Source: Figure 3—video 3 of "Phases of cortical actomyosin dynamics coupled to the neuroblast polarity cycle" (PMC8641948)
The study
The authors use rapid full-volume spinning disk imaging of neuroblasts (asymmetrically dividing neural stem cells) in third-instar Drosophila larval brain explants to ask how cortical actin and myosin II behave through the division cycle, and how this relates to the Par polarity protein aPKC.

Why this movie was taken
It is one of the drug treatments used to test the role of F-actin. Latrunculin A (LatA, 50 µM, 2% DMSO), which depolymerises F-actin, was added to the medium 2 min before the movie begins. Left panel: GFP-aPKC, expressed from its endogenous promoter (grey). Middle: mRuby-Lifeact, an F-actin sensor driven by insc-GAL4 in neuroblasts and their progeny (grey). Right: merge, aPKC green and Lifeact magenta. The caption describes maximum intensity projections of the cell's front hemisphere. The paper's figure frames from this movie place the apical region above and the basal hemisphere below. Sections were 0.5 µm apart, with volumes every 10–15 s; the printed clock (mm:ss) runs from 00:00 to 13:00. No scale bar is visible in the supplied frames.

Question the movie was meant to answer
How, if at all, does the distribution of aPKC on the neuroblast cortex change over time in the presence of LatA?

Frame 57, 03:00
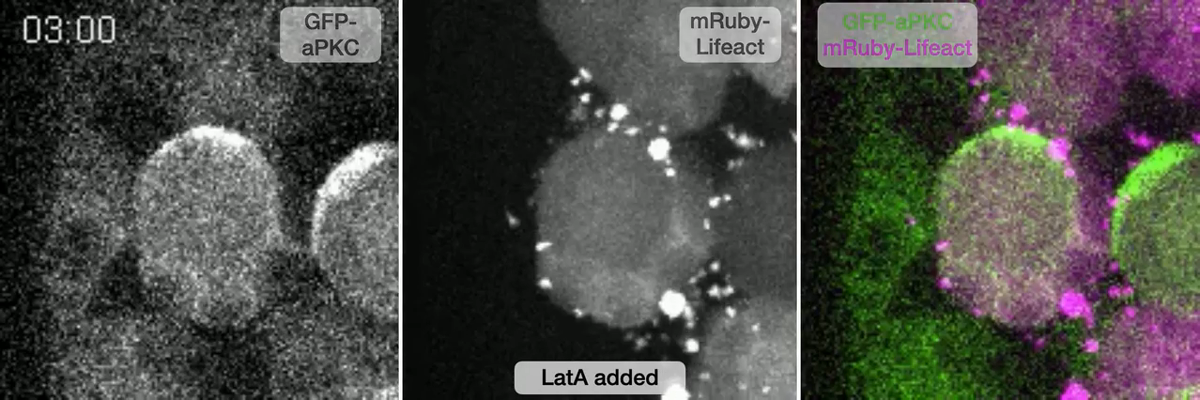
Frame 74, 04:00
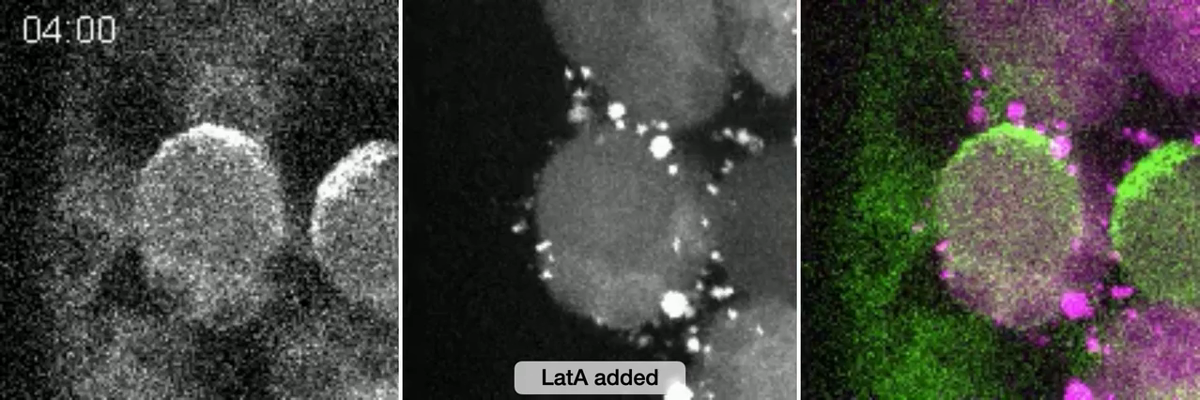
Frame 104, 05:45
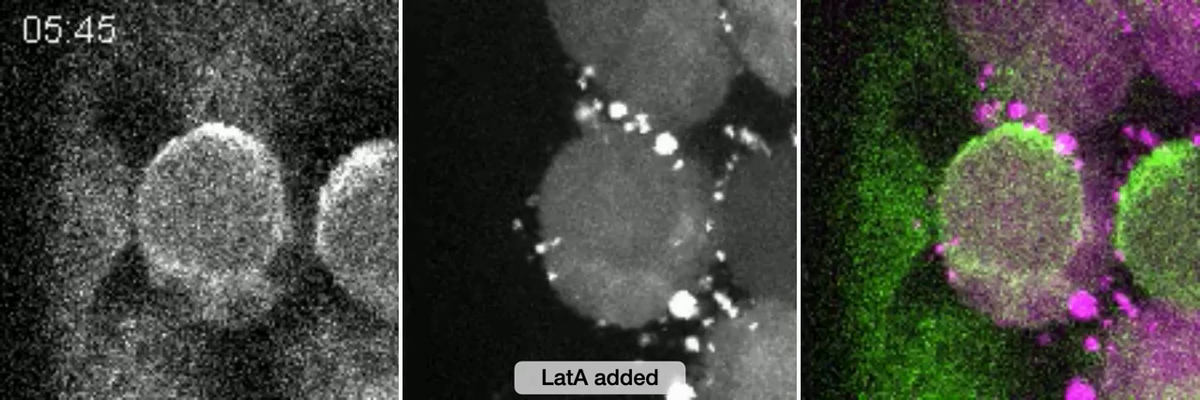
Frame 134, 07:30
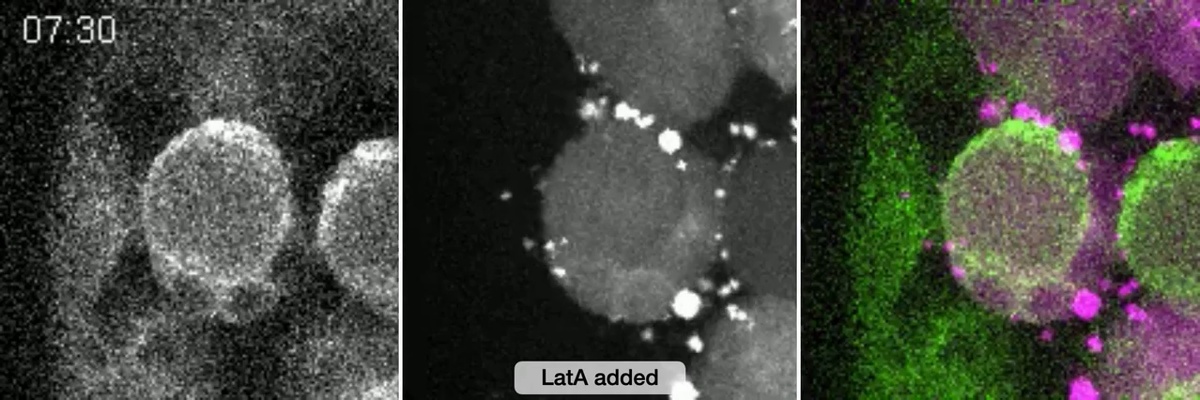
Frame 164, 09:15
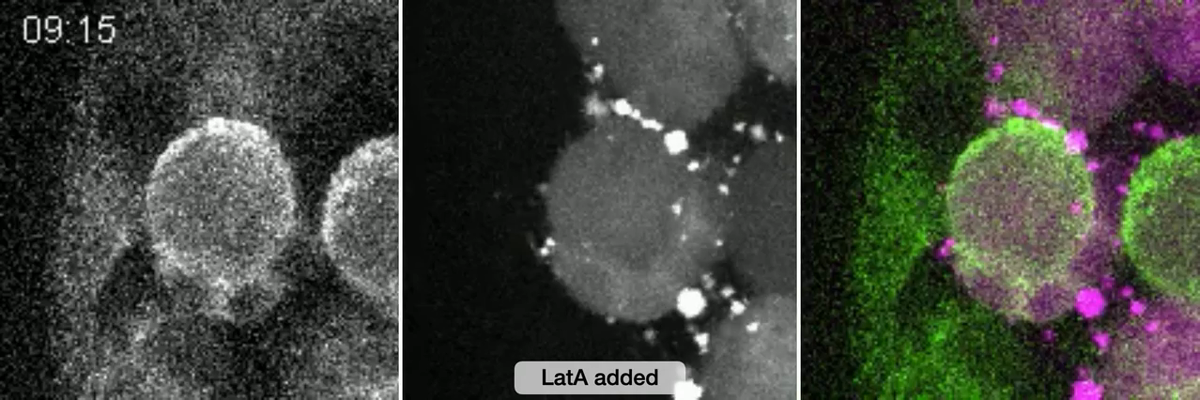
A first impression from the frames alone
New membrane aPKC appears while the cytoplasm dims and the apical crest stays strong, suggesting recruitment as well as leakage from the cap. The frames show a rim emerging on both flanks from about 04:00 and nearly enclosing the cell by 07:30. The interior becomes darker relative to the edge, and the crest is not clearly diluted. The notes found total GFP-aPKC nearly constant. If lateral spread were the only route, the crest should fall as the flanks rise. My inference is that losing filaments, or losing the tension and flow they support, also lets cytoplasmic aPKC bind membrane that is normally kept clear. F-actin would then help limit where or how much aPKC binds, as well as gather bound aPKC. Rounding could put more edge membrane in focus and mimic part of this.

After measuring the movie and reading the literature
Polarity protein spreads after the actin drug
In this drug-treated cell the polarity protein appears along more of the cell edge while its cap stays bright for about nine minutes, but the accompanying dimming of the interior also occurs in all 14 comparison cells without the drug, so the movie does not show that new protein is being recruited from the cytoplasm.

No movie here can say where the flank aPKC comes from: there is no photoconversion, plain membrane marker, 3D volume or DMSO-only cell. What can be checked is whether the pattern is real, and whether it is specific.

In this latrunculin-treated neuroblast it is partly real. Rim excess over the mid-interior climbs from about 2 to 21 grey levels by 7.5 min. The left side gains absolute signal; the right flank barely changes by then and the right shoulder dims. The crest, corrected for clipped pixels, holds until 9-10 min. The interior brightens from 111 to 146 in a minute and then fades to about 105.

That rise and fall looks like nuclear envelope breakdown (NEB), which the authors' earlier paper scores by aPKC entering the nucleus. The interior also dims in 9 of 9 untreated and 5 of 5 CytoD cells, as in 5 of 5 LatA cells. Dimming therefore cannot serve as evidence of binding at the flanks. It is, however, larger on average in LatA (19%) than in untreated (15%) or CytoD (11%) cells, with overlapping ranges, which leaves room for some extra binding.

The combination is not general. Absolute flank rise, interior dimming and a held crest occur together in 2 of 5 LatA cells, this one included. The crest falls in 2 of 5; in Larva 2 NB 1 it drops 182 to 150 as flank and basal edges rise, as spreading predicts. The flank also rises in 2 of 5 CytoD cells, so flank gain alone is not specific to complete actin loss. Two LatA fits are poor. In the three good ones, mean rim signal is about constant in two and rises 7% here.

A lasting crest does not rule out spreading: patches on membrane domains resist LatA while diffuse aPKC leaves, and the projection omits the rear of the cap. Nor does it rule out ordinary recruitment that is no longer gathered apically.

The paper reports the core result for this very cell. Fig. 3B marks basal entry and the retained apical enrichment; Fig. 3D shows basal gain in 5 of 5 LatA cells from single medial sections; the text suggests faster diffusion. The nearest earlier paper, Oon and Prehoda 2019, attributes it to spreading of non-patch protein, and Hannaford 2018 saw it in colcemid-arrested cells.

What remains as new is only the untested idea that actin loss adds cytoplasmic recruitment, which I put at about 0.15.

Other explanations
Probabilities are for the main cause, exclusive of each other and of the best explanation.

(A) First reader's: actin loss allows extra aPKC from cytoplasm to bind lateral and basal membrane. For: steady cap and net rim gain in this cell; cap and flank both rise in L2N2 (181 to 192, 88 to 119); largest mean interior loss in LatA. Against: dimming in 14 of 14 non-LatA cells; L2N1 and L3N1 lose crest; L2N2 shows no rise outside the cap arc with a fixed circle (92 to 88) and no basal rise. Untested directly. 0.18.

(B) Ordinary mitotic recruitment continues and is simply no longer gathered apically. For: recruitment does not need actin; untreated caps strengthen after NEB while the interior dims (cap by eye; interior). Against: apical targeting is reported to end shortly before NEB, and spreading also occurs in colcemid arrest. 0.2.

(C) Geometry: rounding (radius 69 to 75 px), rotation and drift put more membrane in profile; total up 10%. Against: basal gain in single medial sections in the paper's 5 LatA cells (Fig. 3D). 0.1 as main cause, likely contributory.

(D) Display or clipping artefact. Early clipping may hide crest loss, but the clipping-corrected estimate is steady; left reference tissue changes only 76 to 71. 0.02.

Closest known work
Nearest: PMC6524966 (Oon and Prehoda 2019; passages opened). LatA makes aPKC spread basally after NEB while apical patches stay; attributed to spreading of non-patch protein; recruitment does not need actin; NEB scored by aPKC-GFP entering the nucleus. Left as new: only an untested suggestion that actin loss adds cytoplasmic recruitment. Its figure plots were not viewed.

PMC5783611 (Hannaford 2018; passages opened): LatA after NEB redistributes Baz and aPKC to the whole periphery, also in colcemid arrest; ML-7 does not. Route not resolved in the passages read.

PMC8174105 (LaFoya and Prehoda 2021; passages opened): in LatA diffuse aPKC dissipates while membrane-domain patches persist, a ready reason for a lasting crest.

PMC13035065 (2026; one passage opened): Kibra and aPKC in LatA; only that passage seen. 

PMC10238861, PMC5563072: search hits only, not opened.

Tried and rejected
Disc total as a conservation test: rejected, it gains about 10% and the projection omits the rear hemisphere. Raw crest averages: replaced by clipping-corrected estimates; the merge green panel correlates 0.98-0.99 with grey and adds little. Lifeact as a bulk reference: weak, since it is flat or rising in several controls. Rim-to-interior ratio as evidence of rim gain: rejected on its own, because flank/centre ratio also rises in 5 of 5 CytoD cells. Circle fits for L1N1, L3N1 and CytoD4 follow the outline poorly. L2N2 disagrees between methods: flank band 88 to 119 but no rise outside the cap arc (92 to 88), so its change is a lateral extension of the cap. Automatic clip detection oversplit Fig3-video5; boundaries reset. Untreated rims were judged by eye, not measured.

